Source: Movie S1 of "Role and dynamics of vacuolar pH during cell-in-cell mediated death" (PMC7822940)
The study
The authors use keima, a genetically encoded fluorescent pH sensor, to follow pH in cell-in-cell structures, in which one cell is enclosed in a vacuole (the entotic vacuole) of another, and test how vacuolar pH relates to the fate of the inner cell.

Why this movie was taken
It is part of the basic description of pH over time in cell-in-cell structures of untreated MCF10A cells (non-transformed human mammary epithelial cells) stably expressing keima. Left panel: merged keima signal, excited at 440 nm (green) and 550 nm (red), emission 610 nm; greener means nearer neutral, yellow or orange intermediate, redder more acidic. Right panel: DIC of the same field. Cells were held in suspension for 6 h, then moved to cover-glass dishes and filmed by epifluorescence (20x objective). The methods give one image every 10 min for 24 h; this file has 25 frames, so about 1 h apart, with a printed clock from 0 to 1439 min. No scale bar is given. The file's own caption gives only the movie number; its content is inferred from the text.

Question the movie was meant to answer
Does pH in an entotic vacuole, and in the outer cell, change over time, and what happens to the inner cell meanwhile?

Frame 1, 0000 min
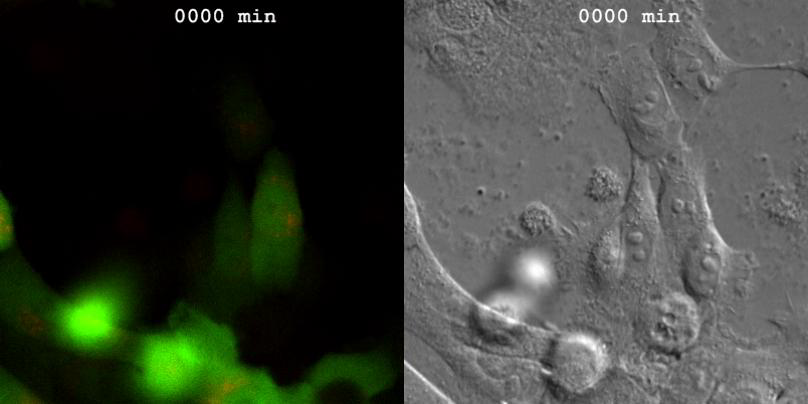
MCF10A cells held in suspension can invade one another: adherens junctions join the pair, and the inner cell's actomyosin contractility helps drive it into its neighbour. It starts out alive inside the outer cell's entotic vacuole. In earlier work on entosis, LC3 lipidation on the vacuole membrane and lysosome fusion often precede its death and digestion, though some inner cells escape. Keima resists lysosomal proteases, so it can keep reporting as its surroundings acidify. This experiment asks whether vacuolar pH falls steadily or fluctuates, and how that relates to the inner cell's fate.

At the start, the cytosol of most keima-expressing cells is near neutral, with 440 nm excitation dominating. Small orange-red clusters in several spread cells are probably lysosomes or autolysosomes that received keima by autophagy, a built-in acidic reference. Cells differ in brightness, probably through expression level and, in rounded cells, thickness.

Many cells have already spread, while two bright, rounded cells lie on or within the lower sheet. They are candidates for inner cells, but no enclosing vacuole is clear enough to confirm this; they could simply be unspread cells lying on top. If enclosed, they are not yet strongly acidified. Two small granular bodies in the gap give only faint, red-weighted signal and are probably dead cell remnants.

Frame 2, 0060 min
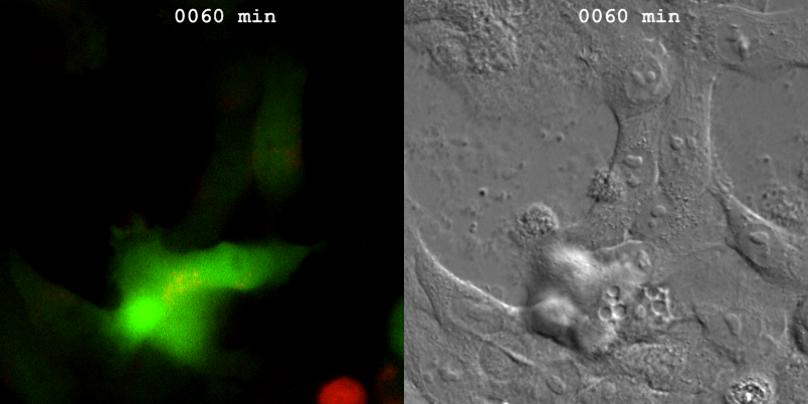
The suspended cells are re-adhering and crawling, and the keima-bright cells by the gap have gathered into one cluster. At least one has flattened, extending a ruffled edge into the gap and a long arm along the neighbouring cells. Actin-driven spreading would produce this within an hour. The orange clusters near its centre are probably lysosomes or autolysosomes, in an otherwise near-neutral cytosol.

One compact, rounded body remains at the cluster's edge and is still dominated by 440 nm excitation, so there is no sign of strong acidification. It may be inside or on top of the spread cell; epifluorescence overlap cannot decide.

A round, granular body at the lower edge is strongly acidic, well beyond the cytosol of its neighbours. It is probably a dying or dead inner cell in an acidified vacuole, though enclosure is not clear. Because no comparable signal was there before, it more likely moved into view than acidified in place. The large clear vacuoles beside the cluster carry little keima, so their pH is unknown.

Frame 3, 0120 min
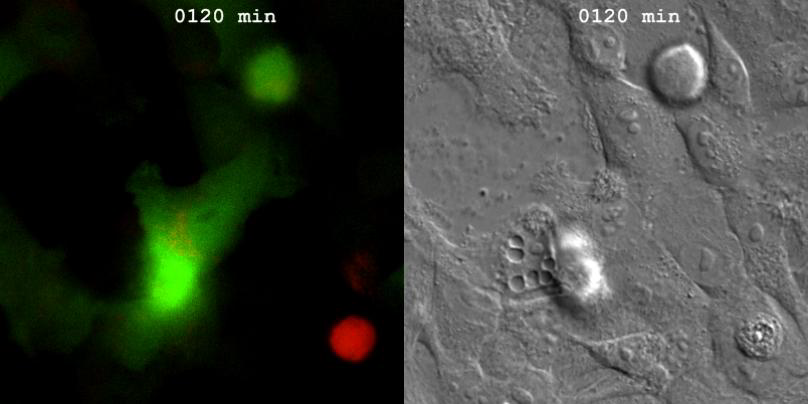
The strongly acidic body now looks more like an inner cell already dead and being digested. It lies in full view as a granular sphere with a sharp rim, apparently set into the cytoplasm of a flat, keima-poor cell, so enclosure in an entotic vacuole is more convincing than before. It stays strongly acidic as it shifts further into the field, supporting the view that it arrived already acidified. A faint acidic patch beside it may be lysosomes of the outer or a neighbouring cell; transfer of keima from the corpse is possible but not shown.

Near the top, a keima-positive cell is now smooth and spherical, probably the spread cell seen there earlier, rounding up for mitosis. Its mostly near-neutral signal argues against an acidified corpse.

The central spread cell has swung its arm to a new angle, while the brightest compact body stays near neutral. The clear vacuoles now lie on that body's other side, so they probably belong to a separate, keima-poor cell.

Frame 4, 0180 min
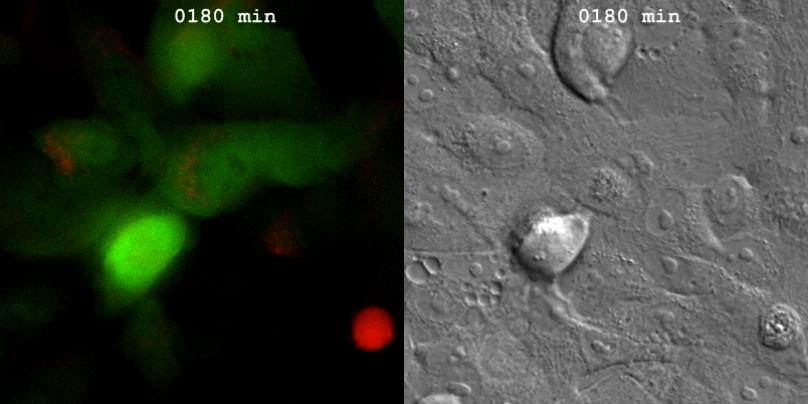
The compact near-neutral cell has pulled clear of the central spread cell, so it was probably resting against or on top of it rather than enclosed. It now has its own pointed outline and a thin tail in DIC, as expected of a live cell polarizing and crawling. The spread cell has moved away, its acidic puncta gathered beside the nucleus, where lysosomes commonly cluster. Spreading and migration have largely closed the gap.

The strongly acidic corpse stays round and granular, so its vacuole has apparently held its low pH for at least two hours. Its projected area is already about a tenth smaller than an hour ago, while its total 550-nm-excited keima signal is almost unchanged. That fits a vacuole losing fluid and digested contents while keeping the protease-resistant sensor. The faint acidic patch once beside it has moved well away, pointing to a neighbour's lysosomes rather than transferred keima.

The smooth sphere near the top, if it is the same cell, is now tapered, with a crescent around a granular interior. No division is visible, which weakens my mitosis reading; it could be respreading or a near-neutral cell-in-cell pair.

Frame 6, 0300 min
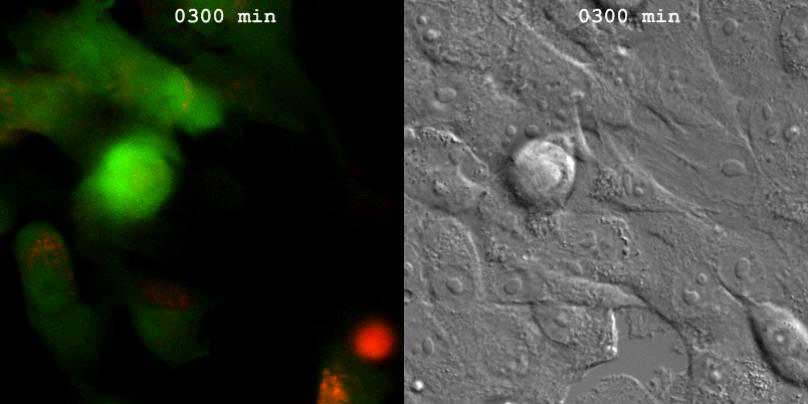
The bright near-neutral cell now looks like a candidate cell-in-cell pair. It has rounded up again, with curved internal boundaries in DIC and a brighter keima crescent partly wrapping a slightly yellower disc. That would fit a live inner cell in a vacuole still near neutral or only mildly acidified, so I was too quick to call it a single crawling cell. A thick rounded cell with its nucleus to one side could look similar.

The corpse's host has drawn up from a flat sheet into a tapered, raised cell with the round body inside, which strengthens the case for enclosure. The corpse remains acidic, but its signal has shifted slightly toward orange and its edge has blurred. This could be a small rise in vacuolar pH, or defocus and overlap with host or neighbouring keima as the cell thickens.

The spread cell elongated, then moved off, keeping its band of acidic puncta. Cells have also parted at the lower edge, opening a new gap. The tapered upper cell left the field, its identity unresolved.

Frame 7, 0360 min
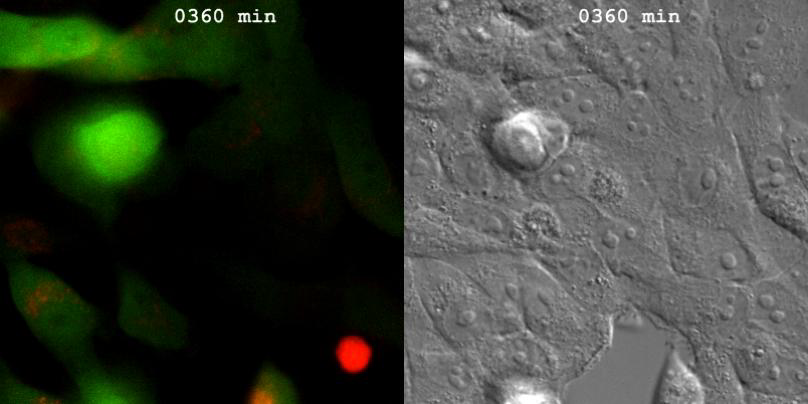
The near-neutral pair now reads more convincingly as cell-in-cell: a bright, compact keima body sits to one side of a dimmer cell that surrounds much of it and tapers into a tail, too asymmetric to be blur alone. DIC shows nested curved boundaries and a pale lobe beside the round body. If it is enclosed, the inner cell is probably alive or only recently internalized, since its keima remains near neutral and the slightly yellower disc has mostly gone. That disc was therefore more likely overlap or a small, reversible pH shift than the start of sustained acidification.

The corpse is again sharply bounded and strongly acid-weighted, so last hour's shift toward intermediate was probably defocus or overlap as the host thickened. The host seems to have flattened back into the sheet. The corpse is now about a third smaller in area than at 120 min, and its keima is brighter per area while its total signal has barely changed. A change of focus would not explain so steady a fall over four hours, so the vacuole is probably losing fluid and digested material and concentrating the sensor that remains.

Neighbouring cells keep crawling, but the lower gap stays open.

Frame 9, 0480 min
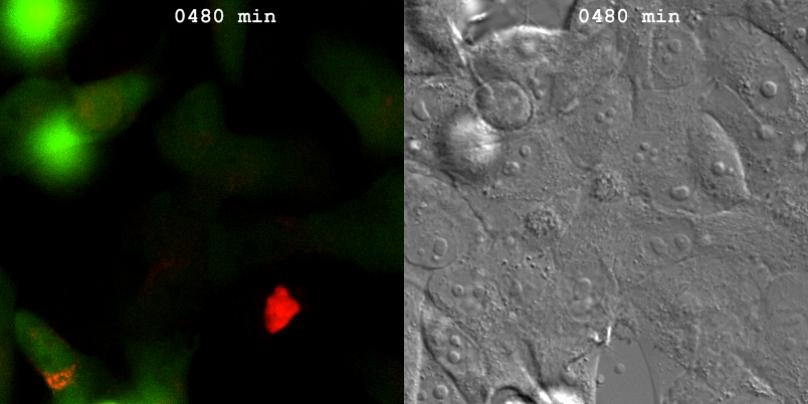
The entotic corpse has lost its round shape and is probably breaking down inside a vacuole that remains strongly acidic. It first grew a small lobe, then became a knobbly, irregular mass, while its keima stayed red-weighted, so the change of form involved no visible return toward neutral. In earlier work, late entotic vacuoles shrink and divide as digested nutrients are exported; the lobes could be such remodelling, or the corpse collapsing within an intact vacuole. No separate fragment has clearly detached. The DIC outline has largely merged into the flat host cytoplasm.

The bright near-neutral cell now stands as a tall, out-of-focus sphere beside a tapered keima cell, which contains a sharply bounded granular disc with a dim, intermediate signal. That disc could be a mildly acidified vacuole with an inner cell. Their side-by-side arrangement weakens my reading of the bright cell as enclosed, unless it escaped, which the frames do not establish.

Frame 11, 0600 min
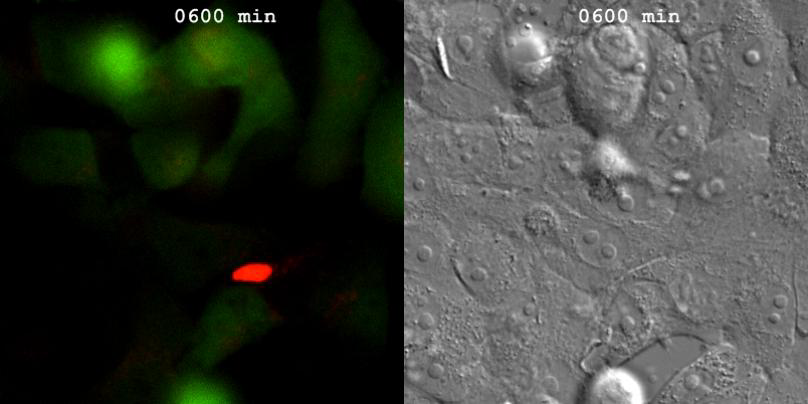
The entotic corpse keeps condensing inside a vacuole that stays strongly acidic. Its knobbly mass narrowed to a wedge and then to a small, smooth ellipsoid, with about a third less projected area than at 480 min. That fits digestion and export of its contents, as known for late entotic vacuoles, though reorientation could account for some of the shrinkage. Its keima stays bright and acid-weighted, but the 440 nm signal has begun to rise slightly, a first hint of a less acidic interior. Faint acidic material now trails beside it; this could be fragments of the vacuole or the lysosomes of its host.

The granular disc in the tapered cell is now the best second cell-in-cell candidate. A dark rim briefly separated its yellower keima from the surrounding cytoplasm, matching a round boundary in DIC, as expected of an inner cell in its own vacuole. Its signal stays intermediate without reddening further, suggesting mild, stable acidification, although overlying near-neutral host keima could mask a lower pH.

The bright sphere remains beside this pair, so my earlier reading of it as the inner cell was probably wrong. Another near-neutral, rounded cell stands by the lower gap.

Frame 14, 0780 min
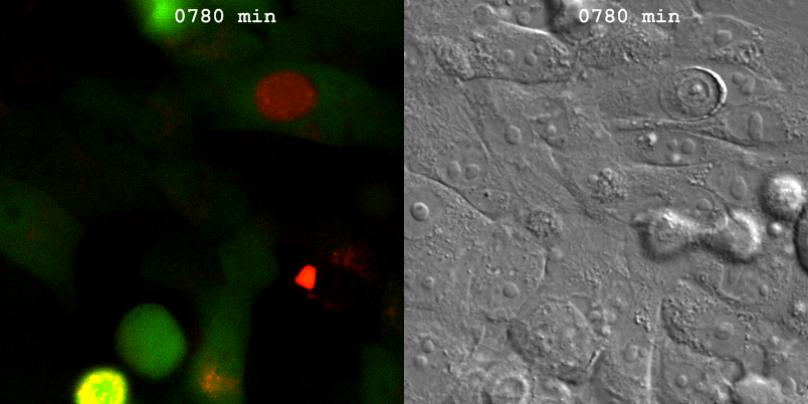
The second cell-in-cell pair is now clear, and its inner compartment has abruptly acidified. The inner cell first sat as a sharp, refractile sphere within a narrow keima-free space, its keima intermediate and at most slightly more acid-weighted by 720 min while the host flattened around it. Within the last hour the 440 nm signal fell away and the displayed 550/440 ratio rose about sixfold, while the surrounding host cytosol stayed near neutral. So the mild acidification I called stable was only a plateau.

At the same time the keima disc grew about 1.7-fold in area to fill the space, and DIC contrast flattened to concentric rings around a small central body, possibly the nucleus. That suggests the inner cell died, swelling or losing membrane integrity so that its keima met the acidic vacuole fluid. Lysosome fusion and V-ATPase pumping probably supply the acid, but hourly frames cannot show whether acidification or rupture came first.

The older corpse has shrunk to a small wedge. It is still acid-weighted, but its 440 nm signal has risen with almost no keima in the cytoplasm around it by 720 min, so a partial rise in pH is possible. More acidic puncta lie nearby, perhaps vacuole fragments or host lysosomes. Above it, two raised, keima-poor lobes joined by a bridge look like a cell finishing division. A bright body of intermediate signal has appeared at the lower edge, its enclosure uncertain.

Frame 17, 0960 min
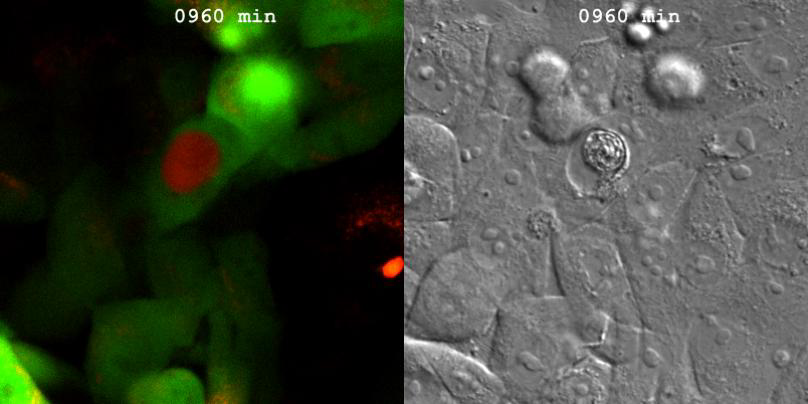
The second entotic vacuole has held its acid for three hours, and its inner cell now looks clearly dead. In DIC, the pale interior had become a dense, granular, refractile ball by 840 min, and it now sits to one side of a clear fluid space. Acid-weighted keima fills the whole vacuole, not just that ball, so the inner cell's membrane has probably failed and released the sensor into the fluid, leaving a condensed, insoluble remnant. This strengthens the rupture reading. The host cytosol stays near neutral right up to a sharp border, with no sign of the vacuole leaking.

The older corpse changes shape from wedge to spindle to ellipsoid but shrinks little more. Its 440 nm signal has climbed further, so it now reads as intermediate-to-acidic rather than strongly acidic. Its host has almost no cytosolic keima, so overlap is unlikely; the vacuole may be losing some of its acidity, though autofluorescence of dense debris could contribute. Acidic puncta spread around the nearby nucleus over the same hours, and in so keima-poor a cell they may carry keima exported from the corpse.

The near-neutral rounded cell by the former lower gap is now a third candidate: DIC shows it ringed by a smooth boundary, apparently inside a keima-poor host. Its outline then becomes angular while its keima stays near neutral, fitting a live inner cell in a vacuole not yet acidified.

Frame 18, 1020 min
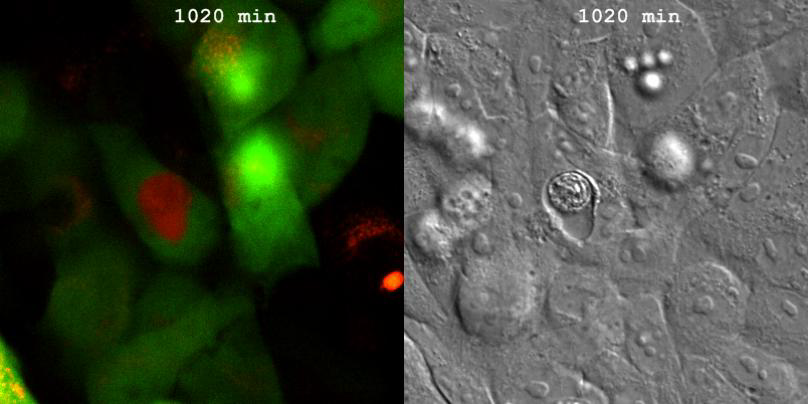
The second entotic vacuole is still strongly acidic, but its host is reshaping it. The host has elongated into a spindle and separated from the cell bearing the bright sphere, while the rounded vacuole has become a teardrop. In DIC, the granular corpse fills the blunt end and clear fluid the narrow end. Red-weighted keima extends through both, supporting released sensor in the fluid. The vacuole probably bends under the host's cytoskeletal tension because its boundary is flexible and the inner cell no longer holds it round. Its projected area may be slightly smaller, but with so little change digestion cannot be separated from reorientation. The host cytosol stays near neutral, so the deformed vacuole shows no detectable leak.

The bright sphere has travelled with its underlying keima cell as that cell spread downward. It remains near neutral after many hours and could be attached on top rather than enclosed. The older corpse is essentially unchanged, a compact acidic residue. I can no longer follow the third candidate confidently.

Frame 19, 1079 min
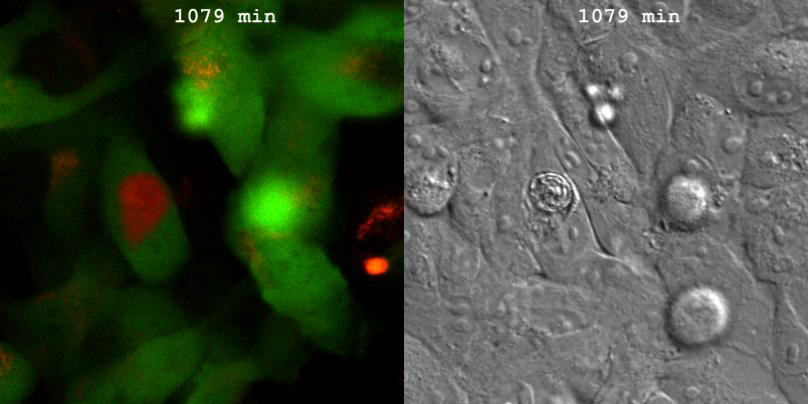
The second entotic vacuole is still strongly acidic, now about five hours after its abrupt reddening, but its fluid part is changing. Last hour DIC showed a sharply outlined clear lobe beside the granular corpse; now small granules and vesicle-like outlines lie there instead, although red-weighted keima still extends beyond the corpse. The lobe may be losing fluid or dividing into smaller vesicles, as known for late entotic vacuoles, but defocus or flattening could also hide its edge. The acidic area has changed little, so shrinkage is not established. The host has become a smooth ellipse with near-neutral cytosol, and no leak is visible.

The bright sphere now overlaps the junction between two keima cells as its former partner extends away. That supports attachment on top over enclosure, and it remains near neutral.

A keima-poor cell has rounded into a smooth, refractile sphere, probably entering mitosis, though no chromosomes can be resolved. The older corpse remains a compact acidic residue, with puncta curving around its probable host's nucleus.

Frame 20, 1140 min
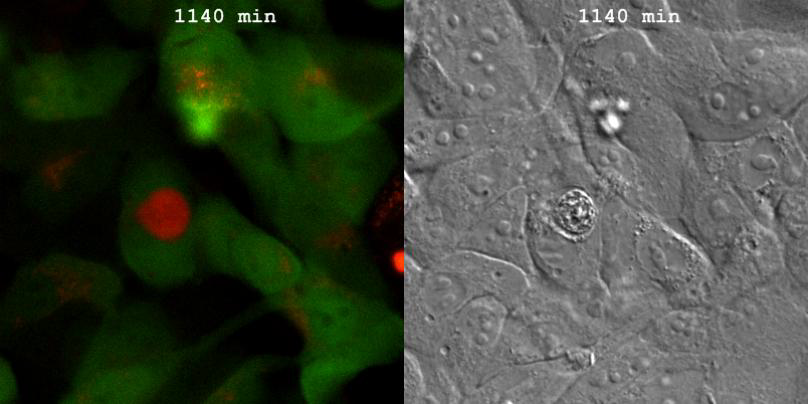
The second entotic vacuole is still strongly acidic after about six hours, and it has rounded up again as its host shortens and broadens. The fluid-filled narrow end has mostly gone, leaving a small point of red-weighted keima to one side, while in DIC a coarse granular corpse now nearly fills the compartment. Its projected area looks somewhat smaller, which fits fluid loss and digestion, but rounding alone could account for part of that. The host cytosol remains near neutral, so the teardrop shape was reversible and did not breach the vacuole.

The bright sphere has gone from the junction, and an elongated, dimmer keima cell lies nearby. The sphere may have spread at last, its signal falling as the cell thinned, or it may have detached; hourly frames cannot decide. No acidified body remains there, so death in a vacuole looks unlikely.

The keima-poor sphere has also disappeared. Division is possible, but no daughter pair is identifiable. The older corpse, still acidic, is leaving the field.

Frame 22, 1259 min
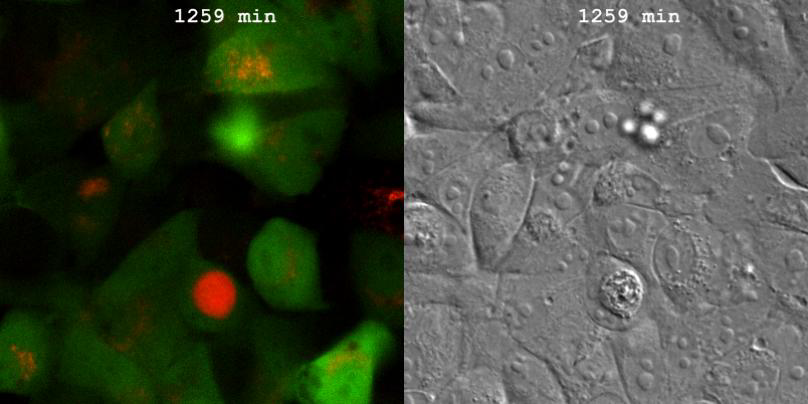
The host of the second entotic vacuole briefly rounded up and then began to respread, without losing the vacuole or its acid. At 1200 min it was a tall, refractile sphere. By 1259 min it had flattened but was still compact, a narrow near-neutral rim and closed DIC boundary around the corpse, lying against a broad neighbouring sheet. This could be mitotic rounding or transient contraction, but no chromosomes or clear daughter pair are visible. The vacuole looked less acid-weighted while the host was round and strongly acid-weighted afterward. Its 550 nm signal rose rather than fell while the host was round, so thick, near-neutral host cytosol over it explains that better than a reversible pH rise.

The vacuole is now a smooth circle, about a quarter smaller and more intensely acid-weighted than two hours ago, with a granular corpse filling it in DIC. Because it was nearly round before, shrinkage is now more convincing. Fluid export probably concentrates the sensor, but the total 550 nm signal has also risen by roughly a quarter, which concentration alone would not produce; a further fall in pH, focus or illumination may contribute.

A bright near-neutral body matching four raised, refractile beads shifts from one upper keima cell to another, probably as loosely attached blebs or debris. It was already there beside the rounded sphere before that sphere disappeared, so it is not the sphere's remains.

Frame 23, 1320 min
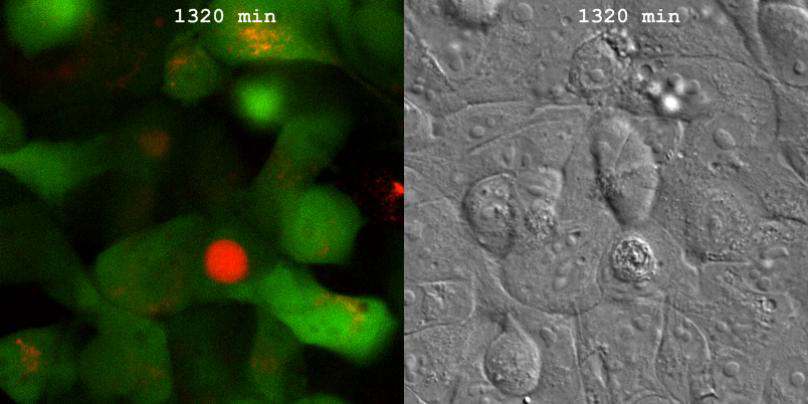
The second entotic vacuole has settled into a stable, strongly acidic state about nine hours after its abrupt reddening. It remains a smooth circle with uniformly red-weighted keima, but its area has barely changed this hour, so no further shrinkage can be claimed. Export may have slowed once most of the free fluid was gone, though one hour is little to judge by. In DIC, the corpse still fills the compartment as a coarse granular ball with a hint of concentric structure. Continued proton pumping by V-ATPase probably holds the pH down.

Keima-positive cytosol around the vacuole looks dim but near neutral, with no sign of a leak. The brighter cell below has stretched toward the vacuole, so which cytoplasm belongs to the host is less certain than before.

Nearby, a keima-poor cell has contracted into a raised spindle, and another pair shows nested DIC boundaries. That pair could be cell-in-cell, but without enough keima its pH cannot be read. The bright near-neutral beads still travel with the upper cells.

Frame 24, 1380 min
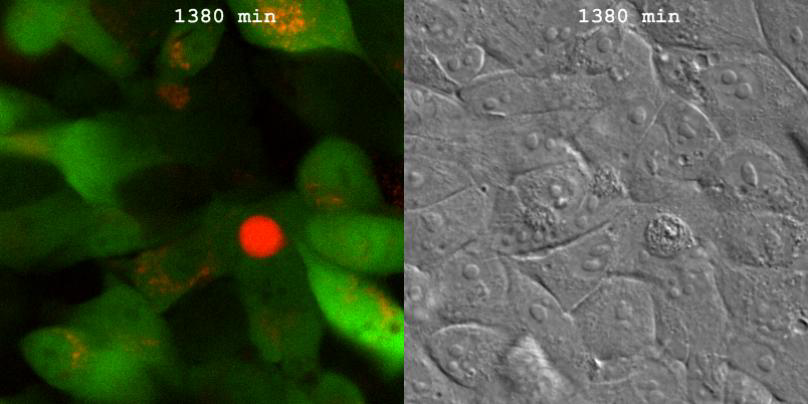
The second entotic vacuole stays strongly acidic about ten hours after its abrupt reddening, with no measurable shrinkage over another hour. Acidification in this pair was therefore a fast step followed by a long plateau. The compartment remains nearly circular, and a coarse granular corpse still fills it in DIC, so digestion is now slow or at least leaves its size unchanged. A small red-weighted nub projects from one side; it could be a bud or a local pull by the host, but no vesicle has detached.

The brighter cell has drawn away with a clear border, leaving the vacuole in dim, near-neutral cytoplasm that extends into a broad tail. That dim cell is the more likely host, and its cytosol still shows no leak.

The raised keima-poor spindle has been replaced by two adjoining flat cells. It may have been finishing division, since DIC showed a line across it last hour, but two crawling neighbours could look the same. The bright near-neutral beads are gone, consistent with loose attachment.

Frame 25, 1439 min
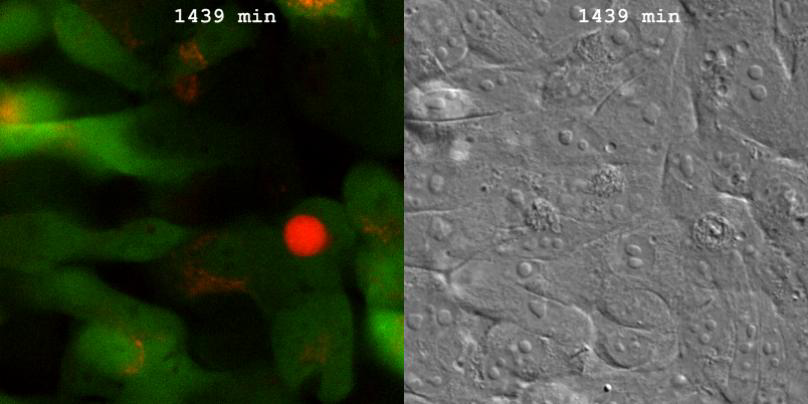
The host cell is carrying its dead inner cell along as it crawls, with the entotic vacuole still strongly acidic about eleven hours after its abrupt reddening. The vacuole has moved with the dim, near-neutral cytoplasm, while two granular bodies nearby in DIC stayed almost in place, so this is migration rather than field drift. Its size is unchanged, and the coarse corpse still fills it. The small acidic nub persists on the same side, which favours a stable bud or extension over a brief tug, but nothing has detached.

The broad tail I assigned to the host now has its own border and looks like a separate neighbouring cell.

In this pair, the inner compartment went from an intermediate plateau through acidification within about an hour to a long acidic hold, while the host's cytosol showed no visible acidification. Digestion is unfinished at the end. One fully followed pair cannot show how typical this is.

